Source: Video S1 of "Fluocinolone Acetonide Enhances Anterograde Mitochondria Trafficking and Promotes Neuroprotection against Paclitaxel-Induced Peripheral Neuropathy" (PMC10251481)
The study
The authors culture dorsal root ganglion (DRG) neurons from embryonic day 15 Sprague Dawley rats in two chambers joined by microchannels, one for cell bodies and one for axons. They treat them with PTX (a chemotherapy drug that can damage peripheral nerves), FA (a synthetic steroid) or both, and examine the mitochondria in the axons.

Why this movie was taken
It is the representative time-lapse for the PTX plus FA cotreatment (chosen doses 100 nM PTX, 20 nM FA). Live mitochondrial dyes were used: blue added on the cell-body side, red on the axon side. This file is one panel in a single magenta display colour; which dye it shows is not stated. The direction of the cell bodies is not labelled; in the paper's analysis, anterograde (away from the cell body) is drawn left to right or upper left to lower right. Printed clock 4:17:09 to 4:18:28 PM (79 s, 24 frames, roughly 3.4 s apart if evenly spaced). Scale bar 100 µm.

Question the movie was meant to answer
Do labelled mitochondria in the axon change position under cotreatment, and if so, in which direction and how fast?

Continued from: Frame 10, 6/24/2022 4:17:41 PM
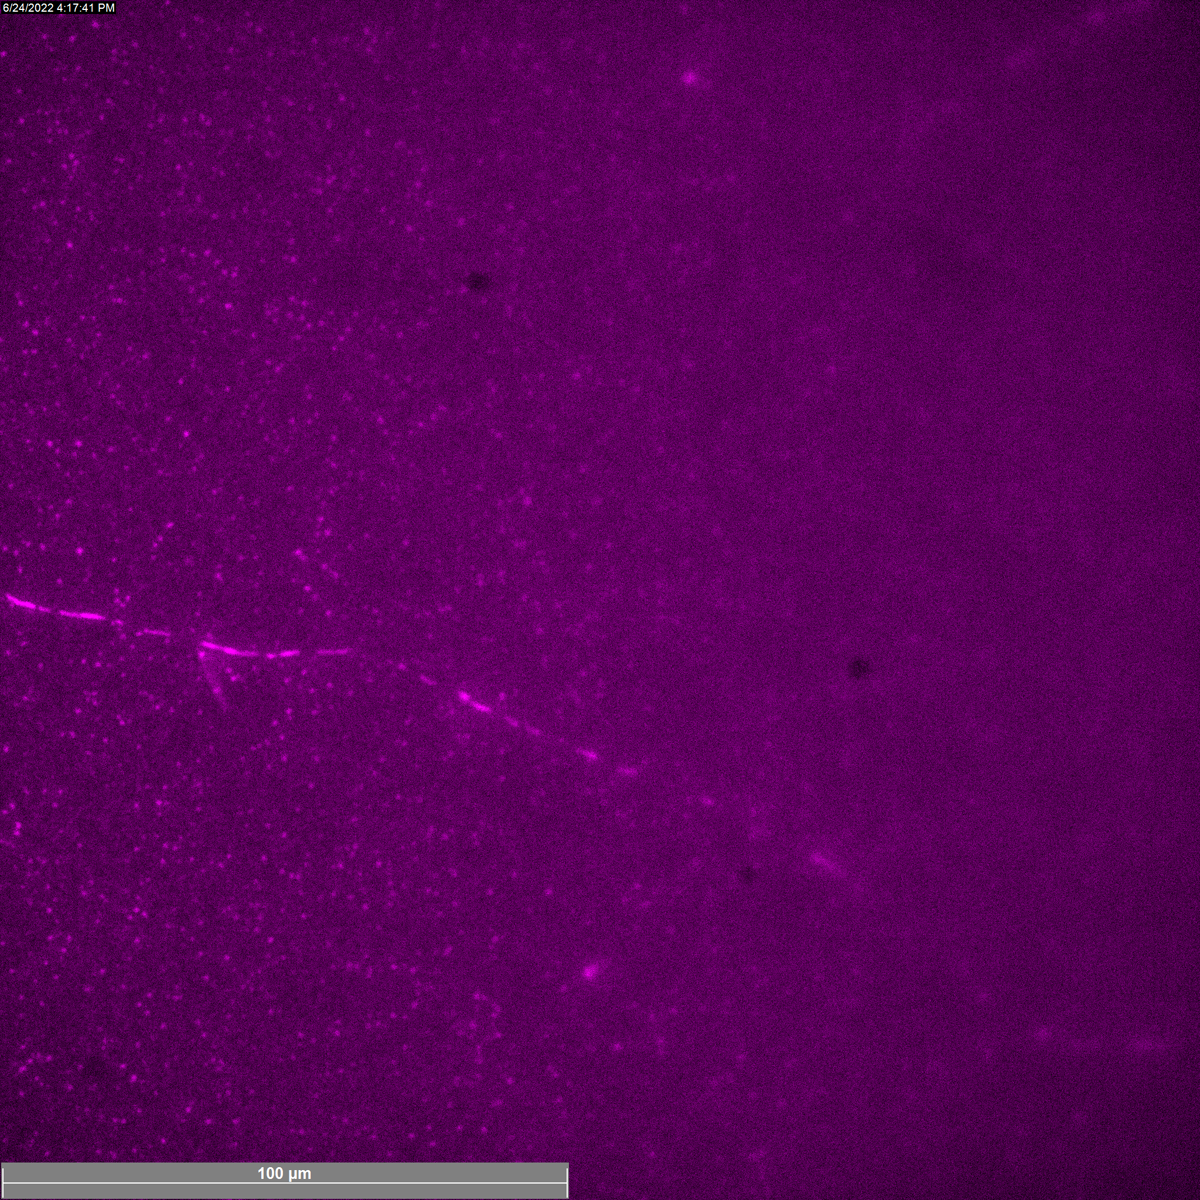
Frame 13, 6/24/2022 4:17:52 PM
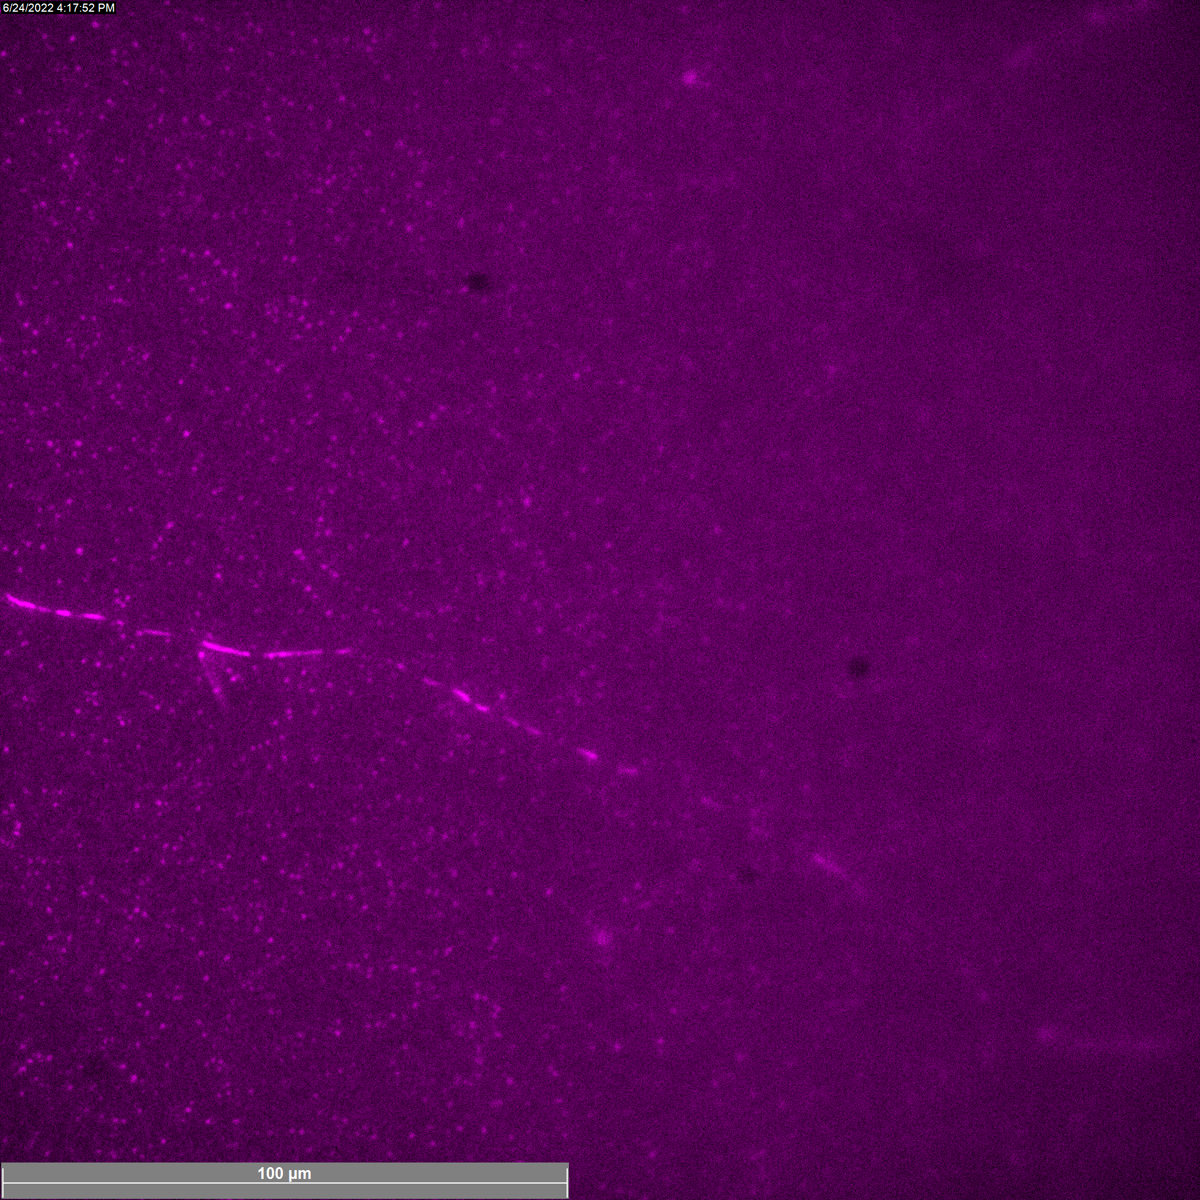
The retrograde (provisional) carrier has stalled just short of the rod, and a second organelle probably passes it going the other way. Label projecting from the rod's bend-side end at 4:17:41 lies against the carrier's front 4 s later. It then coincides with the carrier, which becomes compact and very bright, and by 4:17:52 thin label stretches several micrometres beyond, toward the bend. Those steps add up to about 10 µm in 11 s, near 1 µm/s, in line with the anterograde organelle followed since upstream of the rod. The resulting thread of about 10 µm would then be two or more overlapping mitochondria. One long organelle relaxing after a pull, or a trailing neighbour drawing up behind, remains possible. The rod and carrier are again 2–3 µm apart, so their near-contact was not lasting fusion.

Upstream, the bright label gains a separate bright piece about 3 µm farther from the rod, again retrograde. Beyond the bend, the leading segment creeps about 1 µm the same way and separates into two, by sliding apart or fission. A dim piece between it and the bend has drifted about 2 µm the opposite way since the start, only some 0.05 µm/s, too slow for a typical motor run. The farther faint piece no longer advances.

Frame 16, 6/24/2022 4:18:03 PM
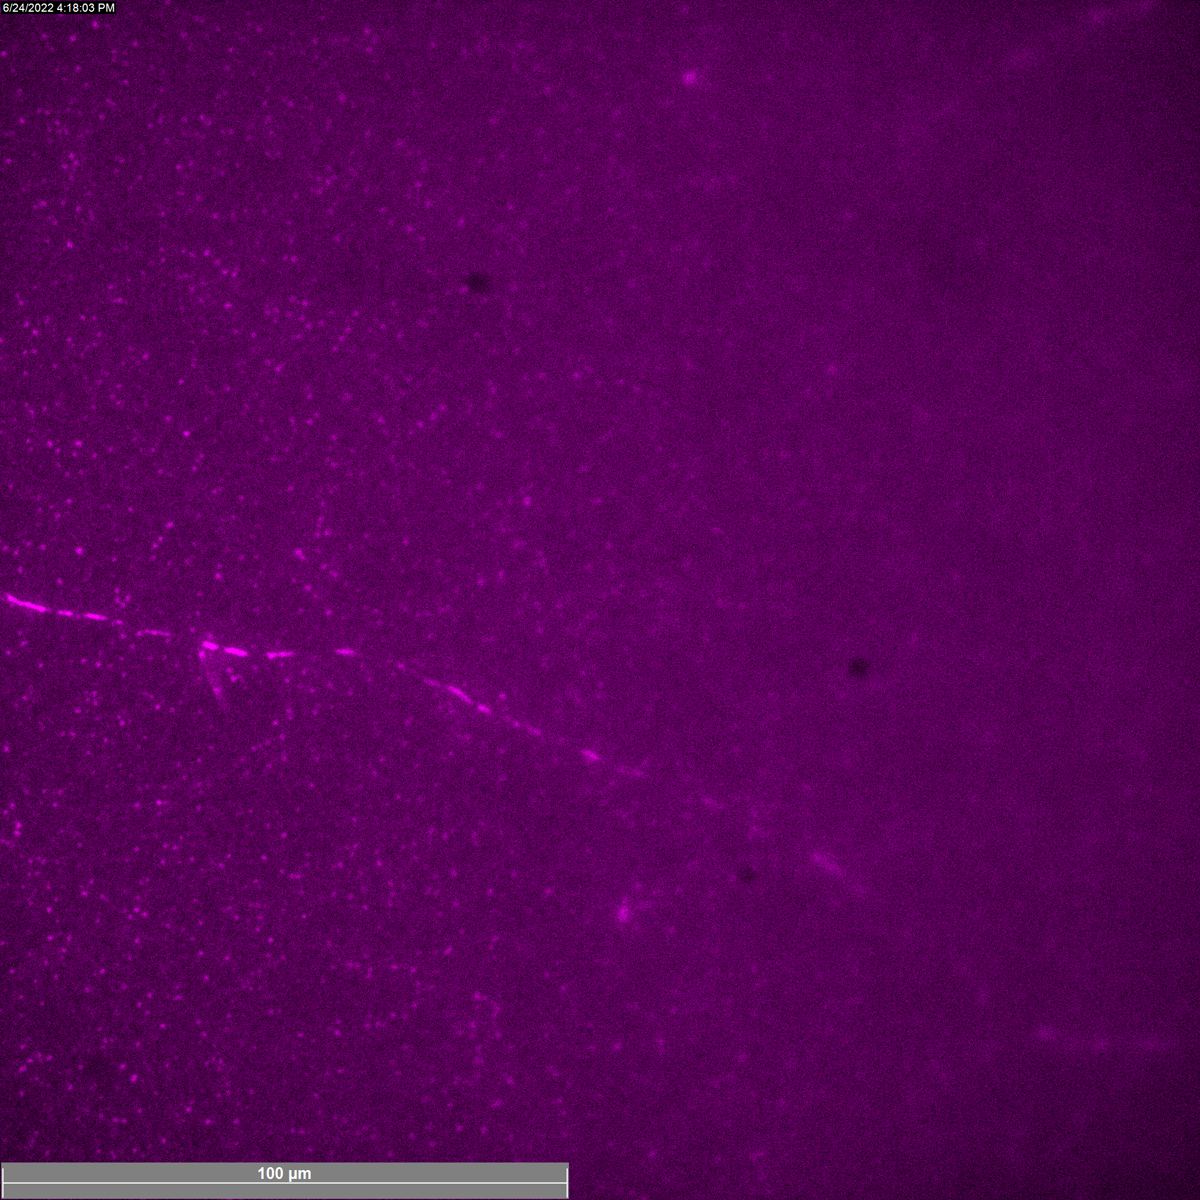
The thread just beyond the rod comes apart in opposite directions. Within about 4 s its far part reaches the next piece out, near the bend, and by 4:17:59 the axon between is clear and that piece is longer and brighter. This is where the anterograde (provisional) organelle would arrive, and it then pauses there. Its near part draws the other way, touches the rod and separates again, leaving a compact 4–5 µm piece where the carrier had stalled. Two or more mitochondria moving apart explain both halves better than one long organelle shortening, though dye redistribution is not excluded.

By the end, the rod shows a gap of about 1 µm with its outer ends almost unmoved. Its middle was dimmer from the start, so this may be two neighbours parting slightly rather than fission; one frame cannot decide.

Upstream, label bridges to the bright segment at the edge of view, then draws in toward that segment over the next 7 s. A mitochondrion arriving there by retrograde transport fits this. Beyond the bend, the leading segment's front creeps another 1 µm retrograde, and its gap narrows and widens without closing for good. Farther pieces show no clear travel.

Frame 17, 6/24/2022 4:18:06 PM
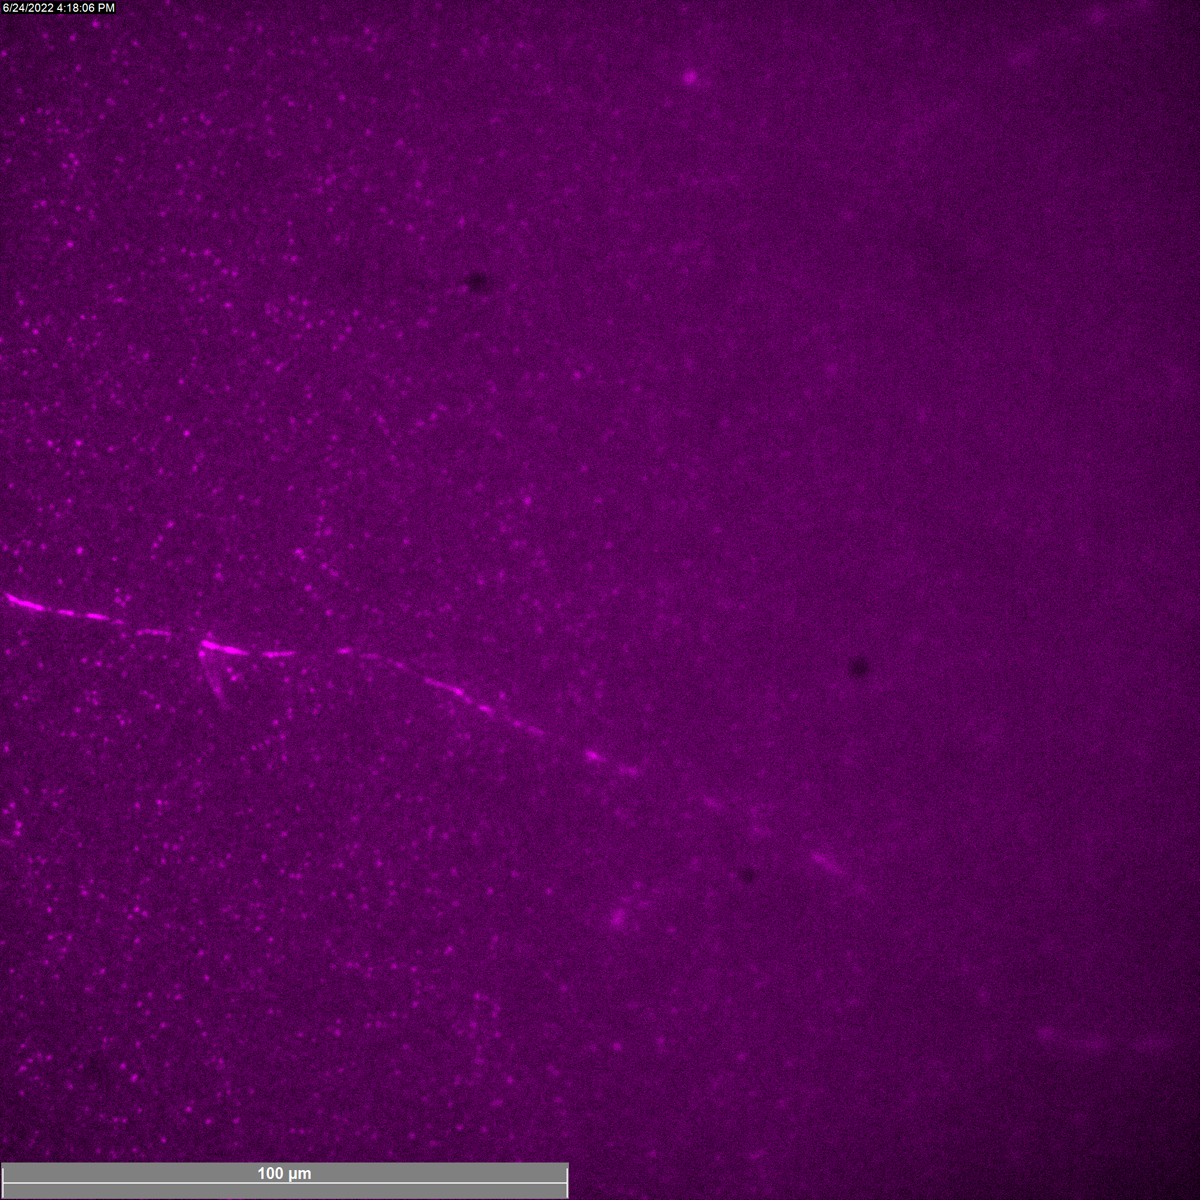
A mitochondrion leaves the paused group near the bend and heads away from the rod. In these 3 s, thin faint label appears in a stretch of axon that had been empty, beginning about 2 µm past the piece where the anterograde (provisional) organelle had paused, and that piece becomes shorter and slightly dimmer. Its leading tip has advanced about 4 µm, a little over 1 µm/s, the same pace as the earlier run, so kinesin-driven transport resuming after a pause is the likeliest reading. A dim mitochondrion stretching or coming into better focus is the alternative, and the next step should tell.

The rod beside the side process becomes continuous again while its outer ends stay in place, returning to the two-lobed look it had at the start. Completed fission is therefore unlikely; two neighbours touching end to end, or dye shifting within one organelle, fits better, and closing the gap does not prove fusion. The retrograde carrier just beyond the rod neither advances appreciably nor passes it.

Beyond the bend, faint label bridges the dim, outward-drifting piece and the front of the leading segment, whose rear separates again. Farther out, the faint piece and the distal streak stay put.

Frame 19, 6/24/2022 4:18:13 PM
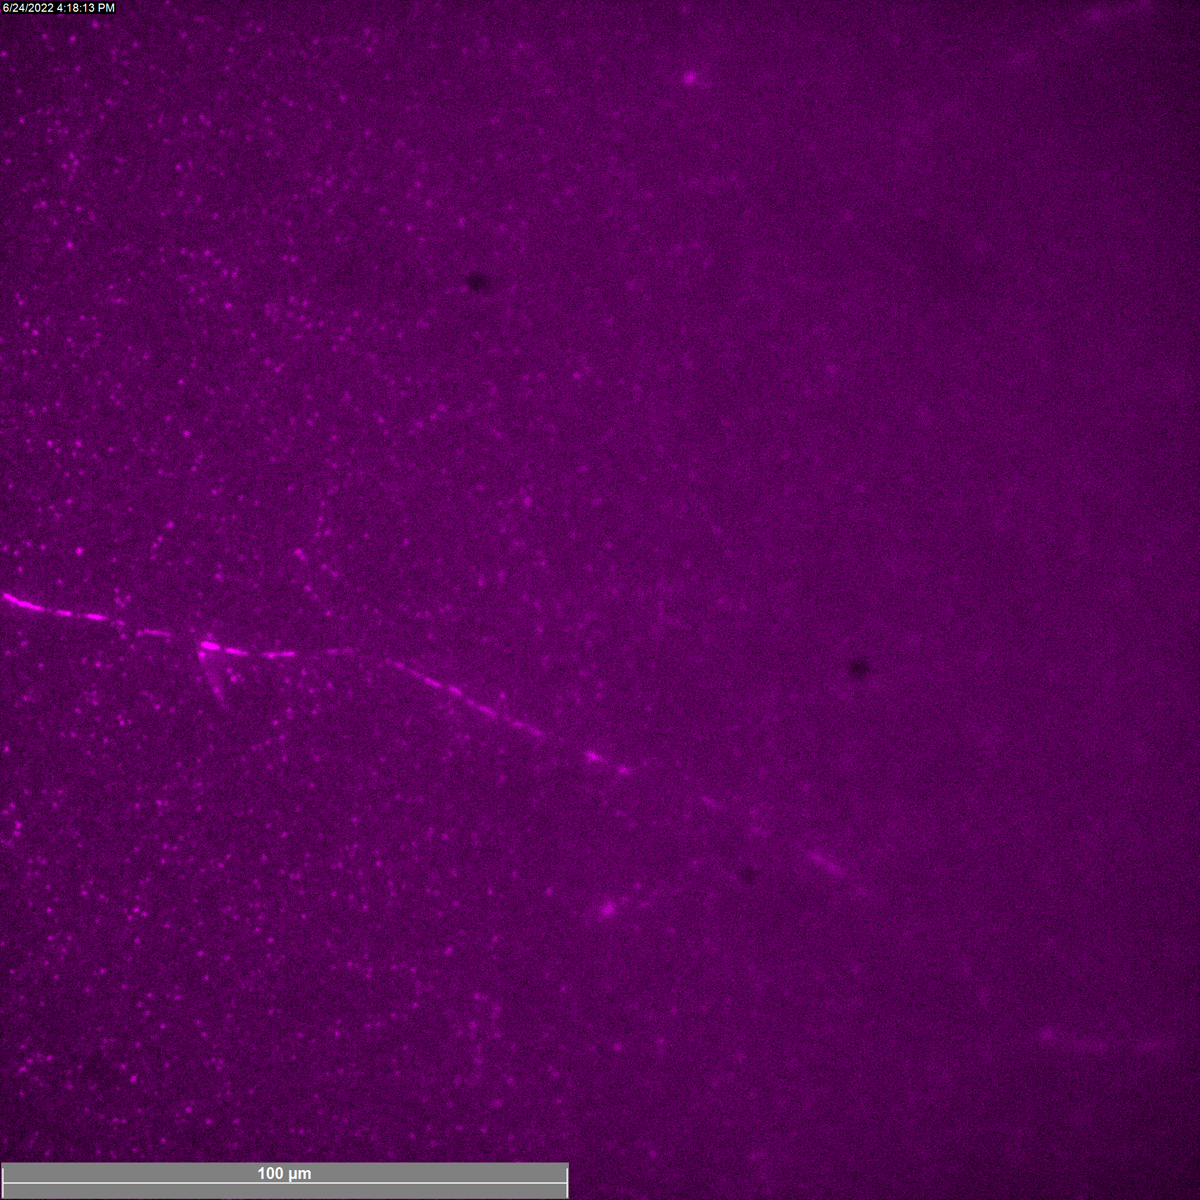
The mitochondrion that left the piece near the bend keeps running away from the rod. Its label advances about 4 µm in each of two steps, roughly 8 µm in 7 s or 1.2 µm/s, first overlapping and brightening a small docked spot, then lying beyond it just short of the dim piece ahead of the leading segment. The place it left is empty again, and the docked spot remains. That is a directed run, anterograde under the paper's convention and probably kinesin-driven, and it makes stretching or a focus change unlikely.

The piece near the bend that it left moves the other way. It slides about 2 µm toward the rod and dims, uncovering faint label behind it, so retrograde and anterograde traffic share this short stretch of axon.

The parked rod stays continuous at first, then shows a gap of about 1 µm again while its outer ends hold. This repeated opening and closing argues against a single completed fission. Two end-to-end neighbours shifting slightly fit better, although a thin neck varying in brightness remains possible. The carrier beyond the rod makes no clear progress. Farther out, one piece becomes more compact, while the distal streak stays put.

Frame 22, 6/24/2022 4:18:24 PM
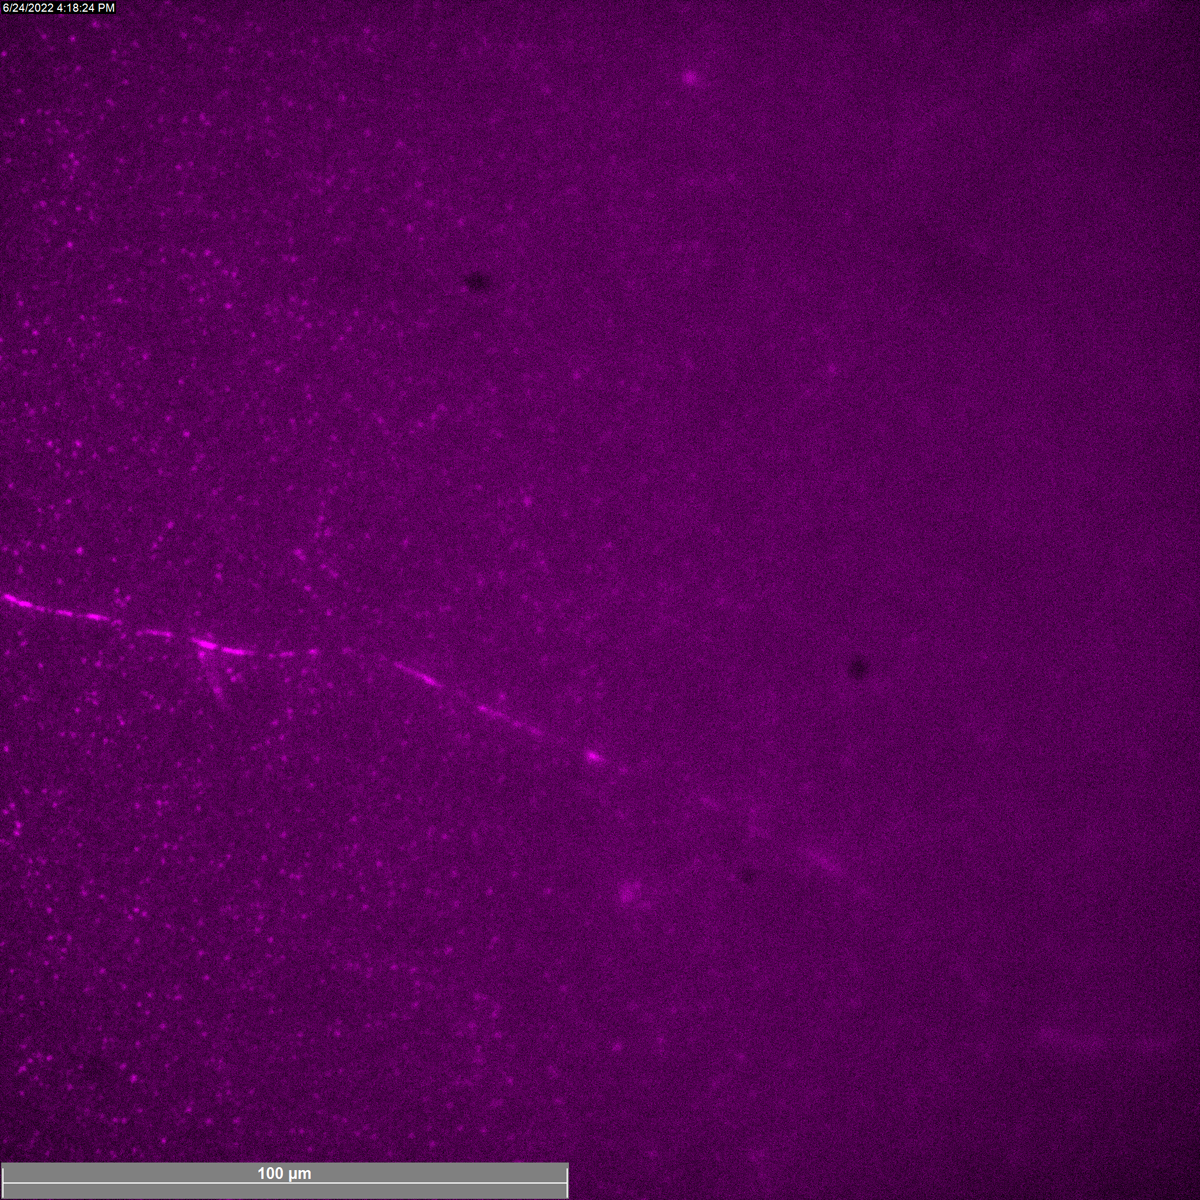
Several mitochondria in this axon step in the same direction, retrograde (provisionally), while off-axon dots hold still. The stalled carrier's label leaves its place just beyond the parked rod by 4:18:17, as the rod's bend-side end lengthens by 1–3 µm before drawing back. The carrier has probably slid onto the rod, although stretching is possible; the short piece parked there all along remains. Faint label also begins to project about 2 µm from the rod's upstream end. Between the rod and the bend, the small dim piece keeps moving toward the rod, by 3–4 µm in 11 s, or 0.3 µm/s, through otherwise empty axon.

The anterograde organelle is no longer distinct: as its label disappears, the dim piece ahead of the leading segment brightens, so it has probably joined or overlapped it. The leading segment then contracts toward the bend. Its rear draws forward 4–5 µm, leaving a nearly empty stretch of about 8 µm before a parked neighbour, and faint label reaches ahead to the docked spot. Because organelles from both sides meet here, how far any single one moved is uncertain.

Farther out, a small piece seems to join the brighter one ahead within about 4 s, near 1 µm/s. These steps fit intermittent dynein pulls ending at docked organelles. Overlap does not establish fusion.

